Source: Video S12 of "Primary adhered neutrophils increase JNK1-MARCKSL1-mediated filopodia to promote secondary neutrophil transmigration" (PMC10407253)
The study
The authors perfuse primary human neutrophils over cultured monolayers of human umbilical vein endothelial cells (HUVECs), made inflammatory with TNFα, and test the role of endothelial kinase signalling in how neutrophils interact with and cross the monolayer.

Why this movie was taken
It belongs to a flow-assay series comparing mock treatment with 30-min pre-treatment with ERK, JNK or p38 inhibitors. This file is probably the JNK inhibitor condition (SP600125, 25 µM); no treatment is printed in the frames, so the inhibitor is not certain. Single panel, widefield transmitted light, greyscale, no fluorescence shown; 10x objective. HUVECs form the monolayer; neutrophils are added at the start, under flow of 0.8 dyne/cm². Printed clock (min:sec) runs from 00:00 to 15:04; 84 frames, so about 11 s apart on average. Scale bar 100 µm.

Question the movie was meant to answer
How do neutrophils behave on an endothelial monolayer given this short treatment, and does anything differ from mock-treated cells?

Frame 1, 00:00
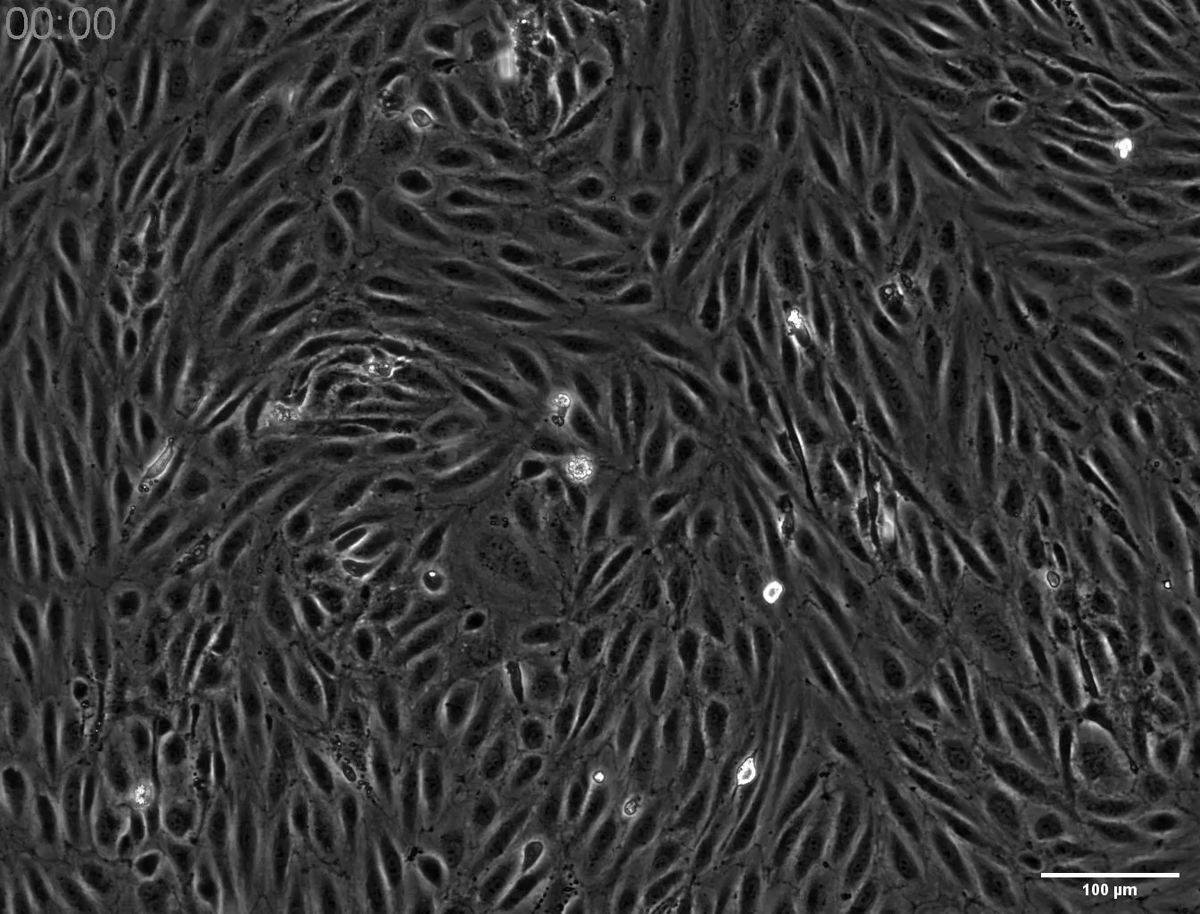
The system is a vessel lining rebuilt in a flow chamber: a sheet of human umbilical vein endothelial cells inflamed with TNFα, over which neutrophils will be carried. In such endothelium, TNFα is known to act largely through NF-κB to raise E-selectin, ICAM-1 and VCAM-1, and it also activates the MAP kinases ERK, JNK and p38. Selectins slow passing neutrophils into rolling. Endothelial chemokines then activate their β2 integrins, which hold ICAM-1 so that the cells arrest, spread, crawl and squeeze across, usually at junctions. The gentle shear of 0.8 dyne/cm² should favour capture. A 30-minute kinase block, probably of JNK here, asks whether acute endothelial signalling shapes these steps, since adhesion molecules made beforehand should largely remain.

At the start the endothelium is confluent and essentially unoccupied. Spindle-shaped cells pack into locally aligned swirls with no large bare areas, and the elongation fits TNFα activation, though without an untreated sheet I can't attribute it. The few phase-bright cells are probably rounding or dying endothelial cells and debris; one still has tapered, spindle-like ends. Some of the small round ones could be early neutrophils, which only later behaviour can settle. No population of arrested or transmigrated neutrophils is evident yet, so this is the baseline.

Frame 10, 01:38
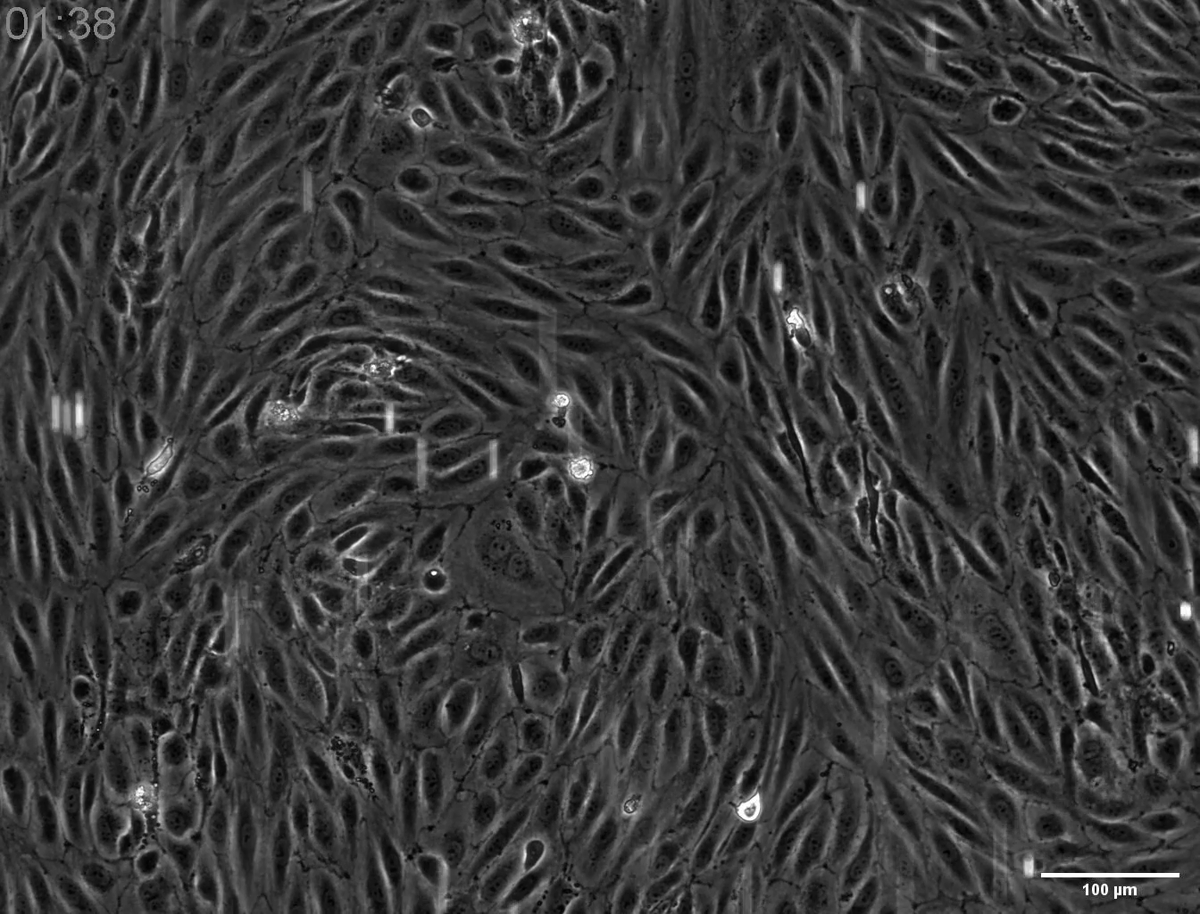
Neutrophils have now reached the endothelium, but almost all are still being carried past it. Faint streaks first appear at about 01:27, and by 01:38 many brighter ones lie parallel across the sheet, each probably a cell moving during the exposure. The shorter, brighter streaks are probably slower cells near the endothelial surface, where shear slows the fluid and selectins could catch them. One near the field's edge is hardly drawn out and may be making first contact, but no new cell has clearly arrested, so β2-integrin adhesion has yet to show itself.

Before they arrived, flow had already tested weak attachments. Several small bright cells were gone by 00:21, and the tapered one slid roughly 25 µm along the streak axis before slowing. The lost cells were therefore loosely held, and their early presence makes them less likely to be captured neutrophils. The monolayer remains continuous, with no new gaps. Any inhibitor effect on capture can't be judged yet.

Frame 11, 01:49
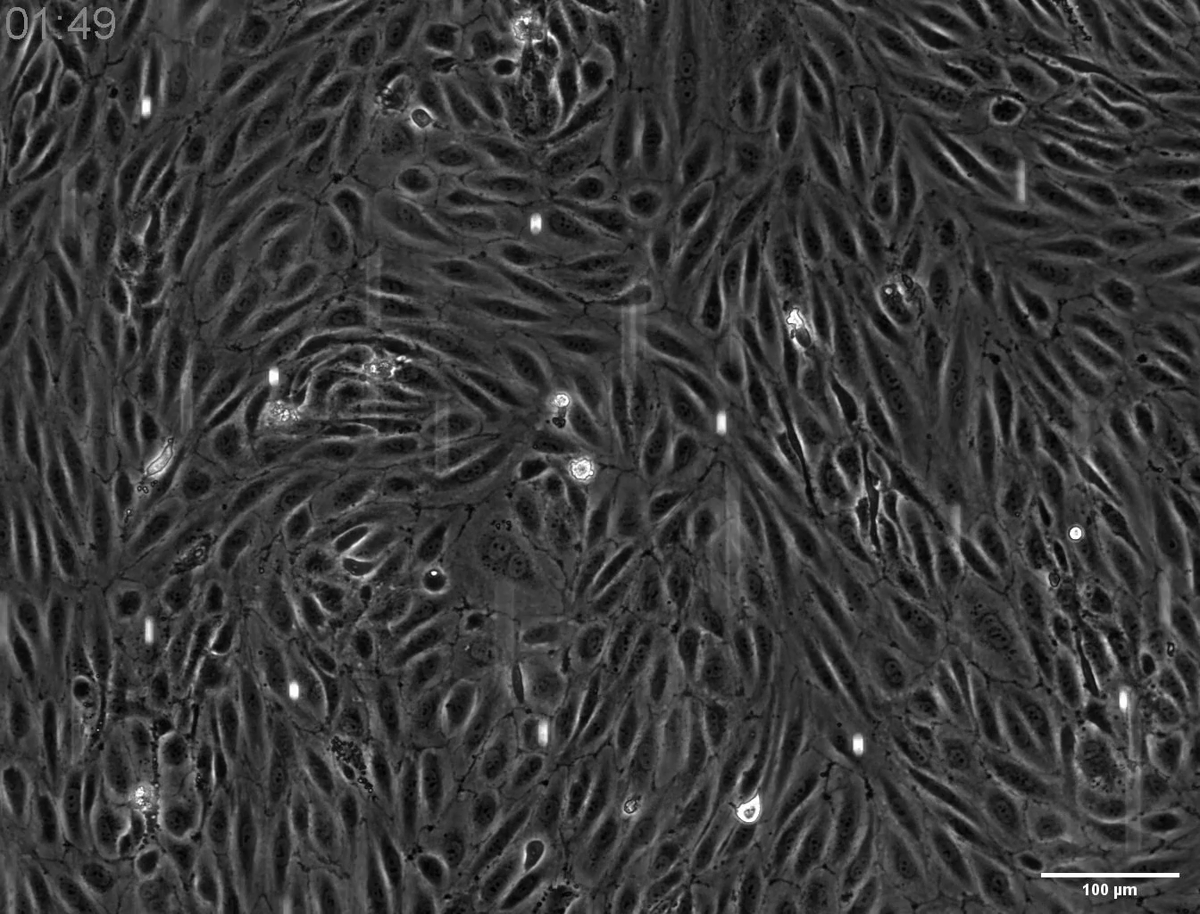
Neutrophils are now engaging the endothelium, and the first has slowed enough to look captured. Beside a cluster of irregular endothelial cells, a round cell about 9 µm across sits where nothing sat 11 s earlier, with no motion blur. It has moved less than its own width during the exposure, so it is either rolling slowly on selectins or newly arrested through β2 integrins; its position in the next frames should separate these. It has not visibly spread or polarised.

About nine other neutrophils leave streaks shorter than most of the bright ones before. Long, faint streaks persist, so bulk flow has probably not slowed; more cells are instead travelling close to the surface. Some may be forming brief selectin tethers, but near-wall fluid drag alone could explain their speed. The possible first contact near the field's edge did not hold, as that site is empty. The endothelial sheet stays closed, but one large endothelial cell downstream of the irregular cluster has begun to gather small dark vesicles, with no neutrophil on it yet.

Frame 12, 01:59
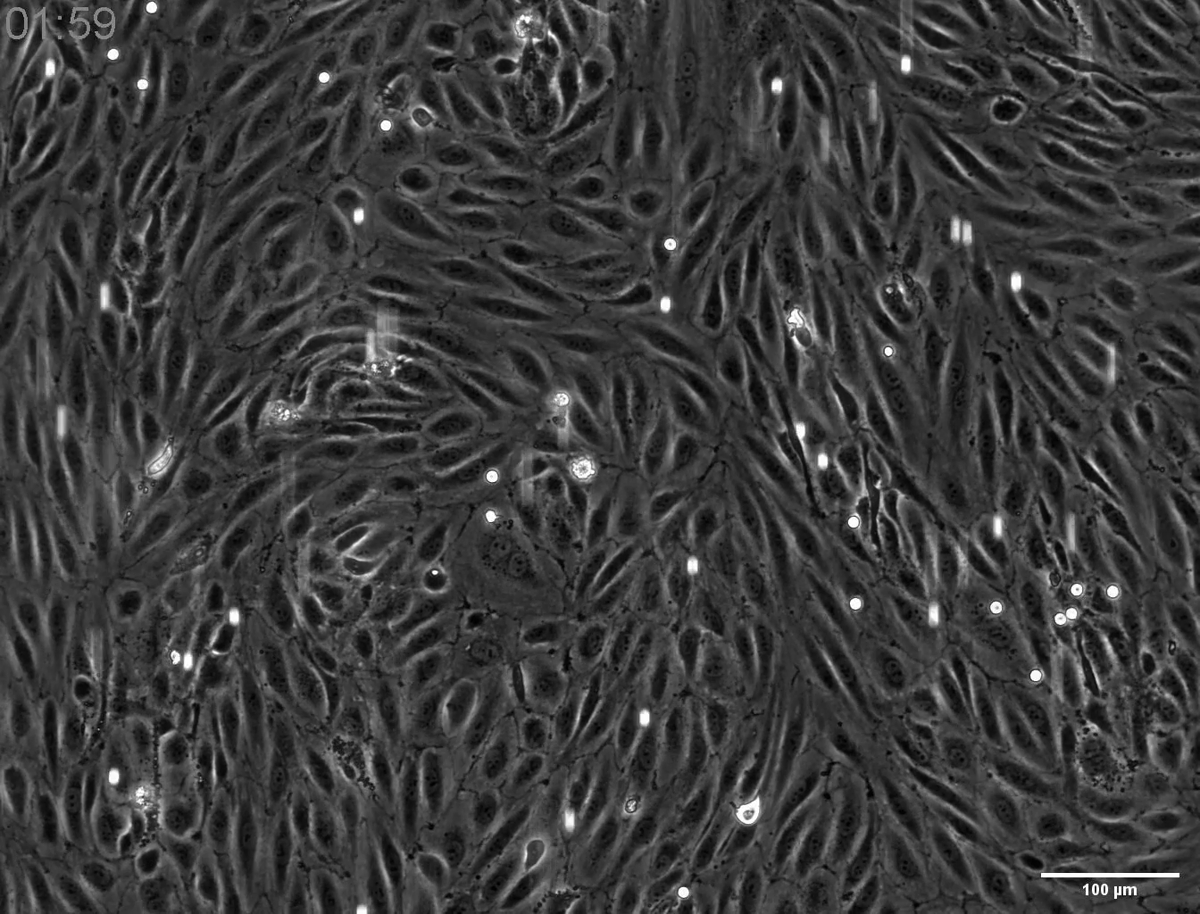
Capture by the endothelium has begun in earnest: about 18-20 round, unblurred neutrophils now sit across the sheet, where 11 s ago there was one. More cells are arriving too, with many short streaks alongside them, so the rise may reflect supply as much as stickiness.

The first slow cell did not arrest, as its site is empty. A round cell lies about 40 µm away along the flow axis; if it is the same one, it travelled near 4 µm/s, which would fit selectin rolling. Whether the other new cells are rolling or firmly held can't be told from their first appearance. All remain round and phase-bright, with no spreading or polarity to indicate β2-integrin adhesion.

Four lie within roughly 40 µm beside the irregular endothelial cells, two of them touching. This could be a locally adhesive patch, neutrophils tethering to one another, or chance. Downstream of them, one large endothelial cell has become studded with dark vesicles since about 01:38. No neutrophil has yet settled on it, so contact did not cause this; stress or early damage from TNFα, the treatment or flow is possible. The sheet shows no gaps. Whatever the inhibitor, it has not prevented initial slowing at the surface.

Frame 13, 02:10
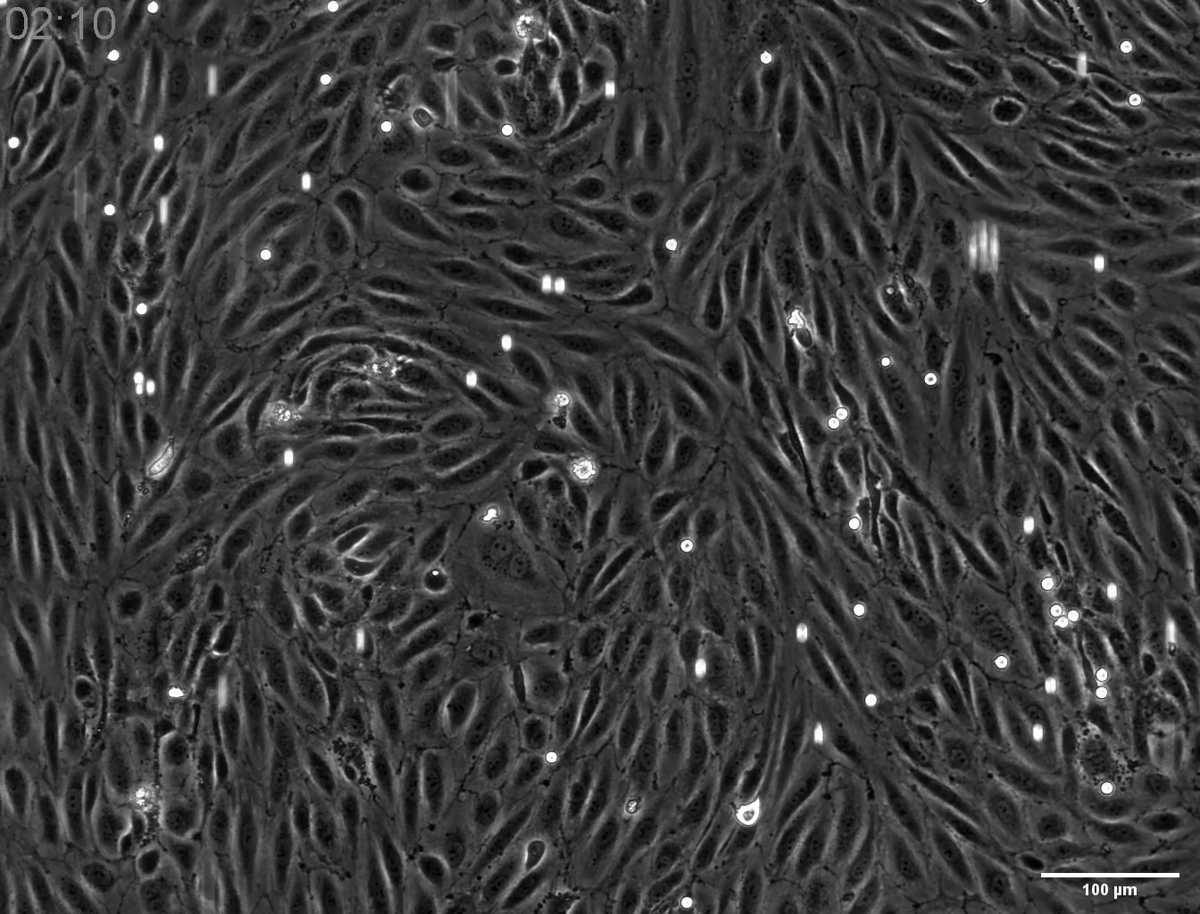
Many of the neutrophils just caught are now holding on. About eight of the round cells seen 11 s ago, including a touching pair beside the irregular endothelial cells, have moved only 1-2 µm, so they are held firmly rather than rolling. Such quick stops fit β2 integrins, activated by endothelial chemokines, binding ICAM-1, though the molecules aren't visible.

Other cells are still in between. Three crept about 5-7 µm, and one probably rolled about 40 µm downstream, near 3.6 µm/s. A few have left their sites, so early contacts are still reversible.

Capture continues, with 30-35 round cells now. A third neutrophil has joined the touching pair, and another pair lies further upstream. That strengthens the case for a local sticky patch or for neutrophils catching one another, but doesn't separate them. One clustered cell has a slightly uneven outline, possibly its first shape change; nearly all others remain round and phase-bright, with no clear crawling or crossing. The treatment, whatever it is, permits rapid arrest.

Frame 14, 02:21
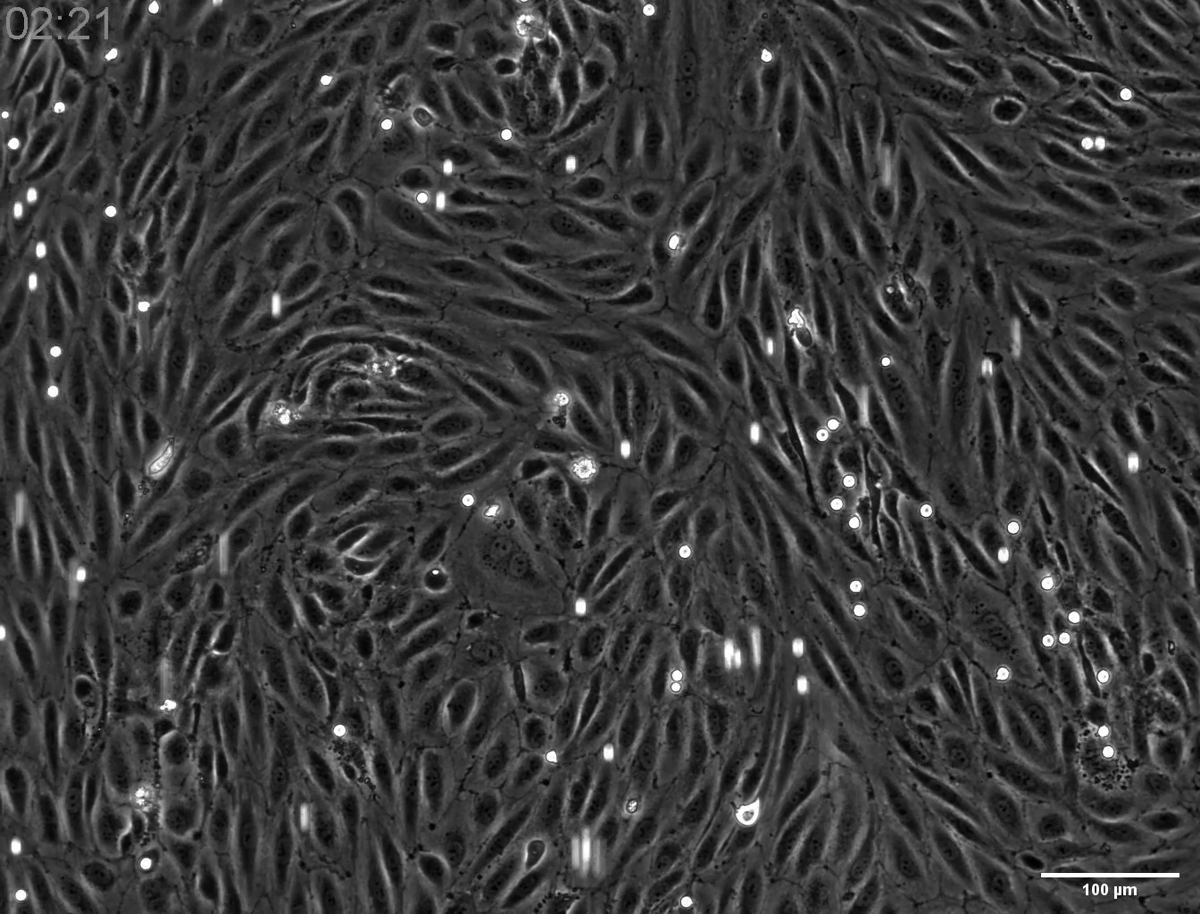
The endothelium is still gathering neutrophils, and the ones it holds longest are beginning to change shape. Roughly 45-50 unblurred cells now sit on it, against 30-35 before. At least ten have stayed within 1-2 µm of their sites, and a few no longer look evenly round. One is drawn out, and another has a thin, darker lobe at its margin. This fits early spreading, probably actin pushing the membrane outward once β2 integrins engage, though nothing has clearly crossed.

Other holds proved temporary. In the trio beside the irregular endothelial cells, only one neutrophil kept its place; the others probably slid 12-22 µm downstream, so at least one of the pair I called arrested had only paused. Another touching pair probably shifted 10-12 µm together, near 1 µm/s, faster than typical crawling and closer to slow rolling.

New touching pairs on ordinary-looking endothelium favour neutrophils catching one another, while fresh arrivals beside irregular cells keep local stickiness possible. The sheet stays closed, while dark vesicles are still accumulating in the one granular endothelial cell.

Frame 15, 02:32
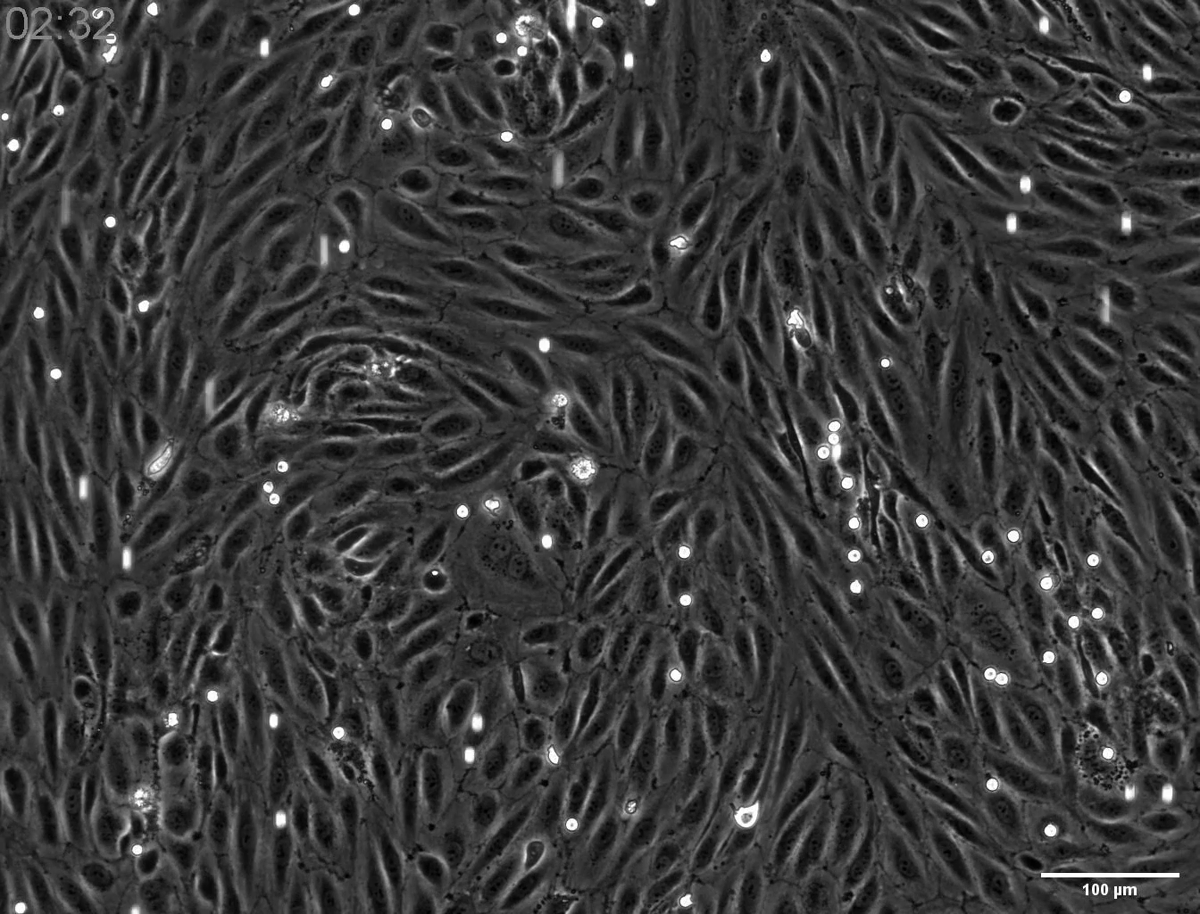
The inflamed endothelium continues to sort neutrophils by how firmly they attach. About 55-60 unblurred cells now sit on it, up from roughly 45. Many stayed within 1-2 µm of their sites, as β2-integrin arrest would predict. Others slid about 3-9 µm, mostly downstream, below 1 µm/s and still round. That fits slow rolling or slipping on weak bonds better than polarised crawling.

Touching a neighbour does not secure a neutrophil. One pair vanished entirely and two others each lost a member, while a new arrival joined a slowly shifting cell on ordinary endothelium. Beside the irregular endothelial cells, the upstream pair probably moved another 12-13 µm together as new cells arrived behind, though one cell staying put could look similar. Neutrophil-neutrophil capture therefore remains plausible, with anchorage to endothelium deciding who stays.

A few longer-held cells are now more elongated or lobed, supporting early spreading. None has clearly crossed, and the monolayer is unchanged.

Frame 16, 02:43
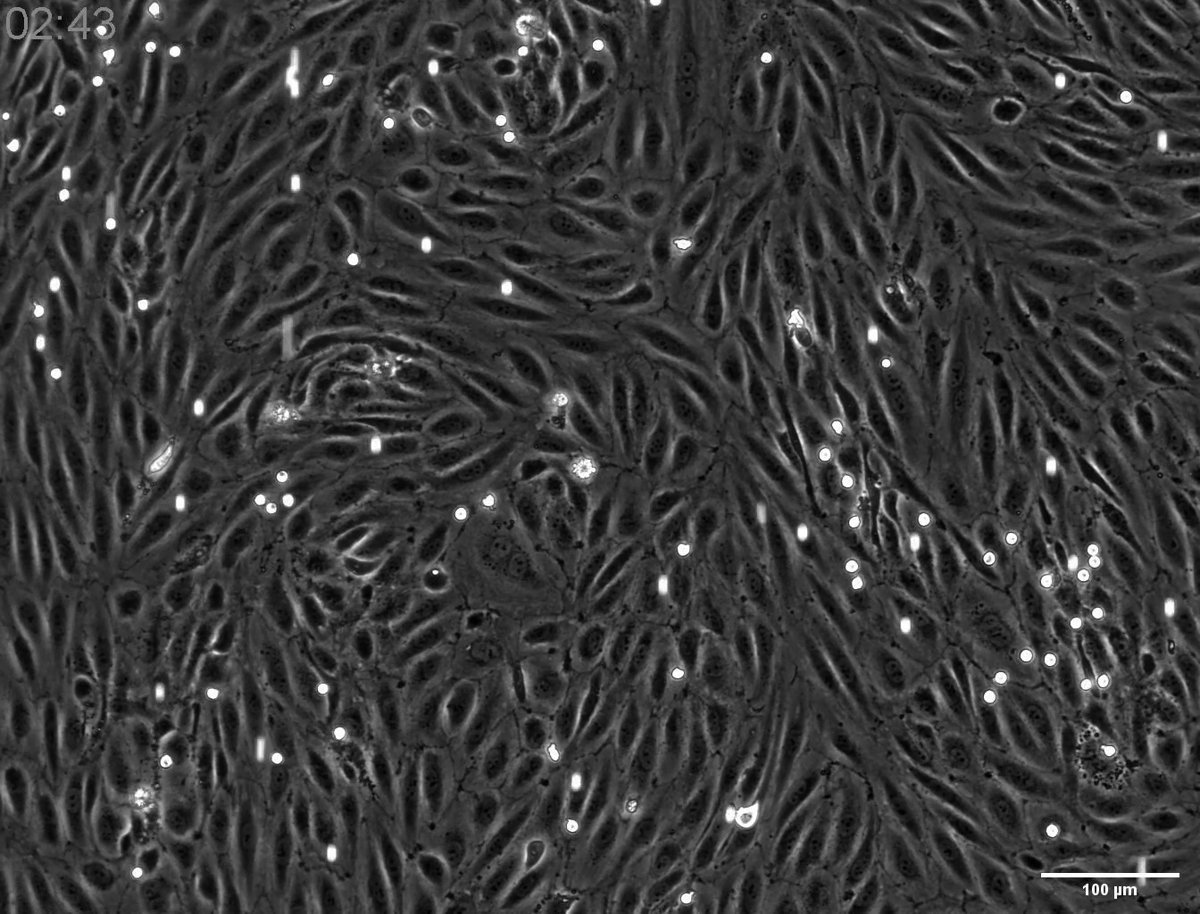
The neutrophils already on the endothelium are settling into firmer hold while flow keeps testing the rest. Roughly 60-65 unblurred cells are present, only slightly more than before, because new captures are partly offset by losses. Alongside the irregular endothelial cells most neutrophils stayed within 1-3 µm, as β2-integrin arrest would predict, but one of the touching upstream neutrophils is gone and another cell shifted about 8 µm downstream.

One touching pair on ordinary endothelium has separated: one neutrophil kept its place, while its partner probably slid about 16 µm downstream. A slowly moving trio elsewhere crept about 8 µm and gained a fourth neighbour. Both fit endothelial anchorage, not contact between neutrophils, deciding who stays.

Shape change is advancing in some held cells. The neutrophil on a granular endothelial cell now has a small pointed protrusion, and another has become lobed, probably through actin-driven spreading or early polarisation. Neither is clearly crawling, none has visibly crossed, and the sheet remains intact.

